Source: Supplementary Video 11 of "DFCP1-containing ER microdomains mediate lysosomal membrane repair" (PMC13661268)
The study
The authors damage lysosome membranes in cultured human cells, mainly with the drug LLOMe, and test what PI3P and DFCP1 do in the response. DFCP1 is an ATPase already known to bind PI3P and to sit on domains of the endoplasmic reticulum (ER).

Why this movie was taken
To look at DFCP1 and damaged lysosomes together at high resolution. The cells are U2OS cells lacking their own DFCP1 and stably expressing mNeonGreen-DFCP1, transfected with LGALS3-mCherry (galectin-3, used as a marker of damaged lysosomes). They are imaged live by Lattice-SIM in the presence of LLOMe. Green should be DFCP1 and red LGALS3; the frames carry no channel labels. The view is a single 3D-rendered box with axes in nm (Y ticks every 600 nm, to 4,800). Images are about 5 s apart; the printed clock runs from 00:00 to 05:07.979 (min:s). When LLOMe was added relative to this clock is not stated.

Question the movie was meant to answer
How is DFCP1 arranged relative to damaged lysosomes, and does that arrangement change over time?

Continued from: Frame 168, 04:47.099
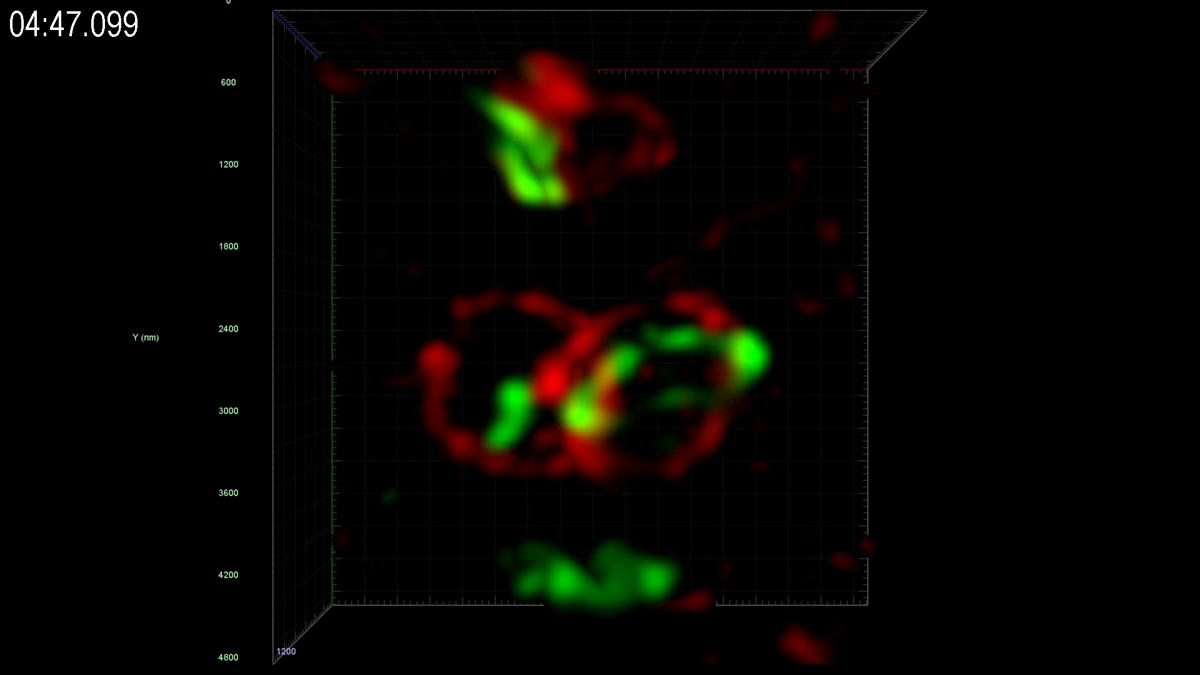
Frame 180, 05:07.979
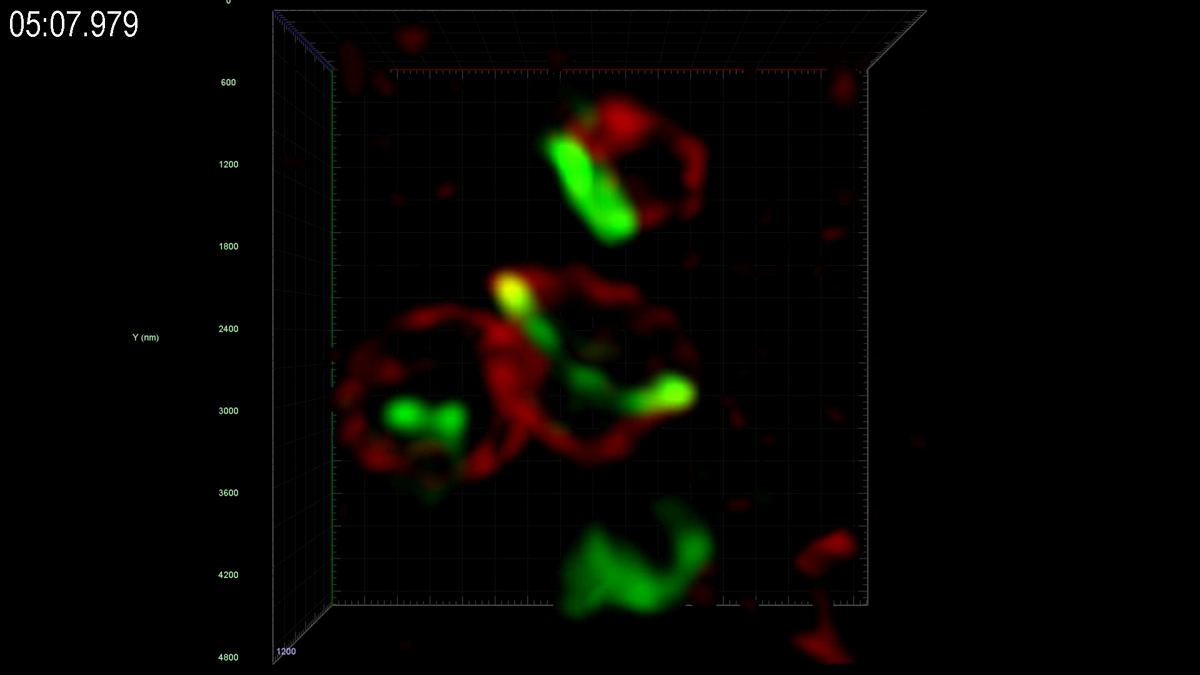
The lysosome's DFCP1 settles into one strand spanning the damaged membrane, held at both ends. By 04:52 the hairpin has become an arch between two bright ends overlapping the LGALS3 rim; it flattens by 05:02, then sags across the face. The ends stay about 1.3–1.5 µm apart while their axis turns by roughly 50°, nearly half of it in the last 5 s. The LGALS3 outline shows no matching turn in that step, which favours the strand sliding or swinging over the lysosome spinning, though the patchy outline makes this weak. The ends are probably sticky, perhaps PI3P-rich, sites joined by flexible ER-derived membrane. The turn also carries DFCP1 off the shared flank, so the overlap noted there was passing.

The upper neighbour's parallel strands open into a narrow hairpin, then close into a bar about 0.8 µm long outside its rim, probably one folded strand or loop seen edge-on. Its DFCP1 signal is now about three times that at 03:18, so this lysosome accumulates DFCP1 while the first one loses it. The other neighbour has DFCP1 that fades, splits and shifts. The departed domain stays off the lysosome, folding into a hook.

By the movie's end DFCP1 still forms local, shifting strands and never a fixed, uniform coat.

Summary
LLOMe breaches lysosomal membranes, letting galectin-3 (LGALS3) bind luminal sugars. DFCP1 can bind PI3P and ER, so it may mark sites where the two meet; neither is labelled here.

At 00:00 one damaged lysosome carries only separate DFCP1 patches on or against its rim. They broaden into a band by 00:42 and form a ring by 01:08, which opens at 01:24–01:34 and recloses by 01:44. Thick domains persist while thin links between them come and go within about 5 s. Meanwhile the lysosome's DFCP1 signal about triples by 02:31. A nearly continuous loop forms by 03:18 and lasts more than 15 s; it lies just outside LGALS3 along the upper and far rims but crosses inside its lower margin, so it is a tilted or partial collar. It comes apart around 03:50–04:00 as about half the signal is lost. By 05:08 one strand spans the lysosome between two bright ends, with about a quarter of the signal at 03:18.

Bending, sliding and relinking of existing, probably ER-derived membrane best explain the fast changes of shape; slower gain and loss of DFCP1 run alongside. Tumbling, depth overlap and movement out of a volume little deeper than a lysosome add to the apparent changes. LGALS3 labelling persists, so neither resealing nor lysophagy is demonstrated.

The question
The movie answers partly. It shows clearly that DFCP1 is arranged locally around damaged lysosomes, as patches, strands, loops and partial collars, rather than as a uniform coat, and that this changes within seconds. Patches at 00:00, the open ring at 01:23.519, partial encirclement at 02:15.719, the tilted collar at 03:18.359 and the single strand at 05:07.979 show this best. DFCP1 lying outside the LGALS3 lining is clearest along the upper rim at 03:18.359.

Companion movies by the same authors support the pattern: beside an ER marker or LAMP1, DFCP1 goes from a bar on one side to a ring within about 2 min, and the ring in the LAMP1 movie later breaks up. In others, DFCP1 scarcely accumulates with the VPS34 inhibitor SAR405 or without its ER-binding region, so both PI3P and ER binding matter for recruitment.

This movie does not show how PI3P or ER sets the local pattern, whether ATPase activity drives it, or whether it aids repair. One rendered view cannot separate remodelling from rotation, and the time since damage is unknown.

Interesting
1. Damaged lysosomes differ in DFCP1. One neighbour, long DFCP1-free, shows it from about 04:00, nearly loses it at 04:26 and regains it; another LGALS3 ring lacks it at 03:18. Recruitment may follow local PI3P or repair stage. I am confident of the difference, less so of its cause. Tracking many lysosomes from LLOMe addition with a PI3P probe beside DFCP1, and adding SAR405 once DFCP1 is in place, would test this.

2. DFCP1 loops recur around an LGALS3-rich spot (around 02:31, 03:03 and 03:50). It could be a bud or vesicle being constricted by DFCP1; in starvation, ATPase mutants delay constriction of large omegasomes (PMC10329651). Confidence is low, since overlap is possible and no release was seen. Faster volumetric imaging with a lysosomal membrane marker, comparing ATPase mutants, would help.

3. The main lysosome loses about three-quarters of its visible DFCP1 between 03:18 and 05:08, while the upper neighbour's signal about triples and total LGALS3 stays level. This argues against bleaching alone and may reflect lysosome-specific PI3P turnover or membrane transfer, though the nearby neighbour gained only about a third of the abrupt loss near 04:00. Confidence is moderate: the rendered signal is partly saturated and depth is limited. Volume-integrated intensities, ER labelling and photoactivatable DFCP1 could separate these.

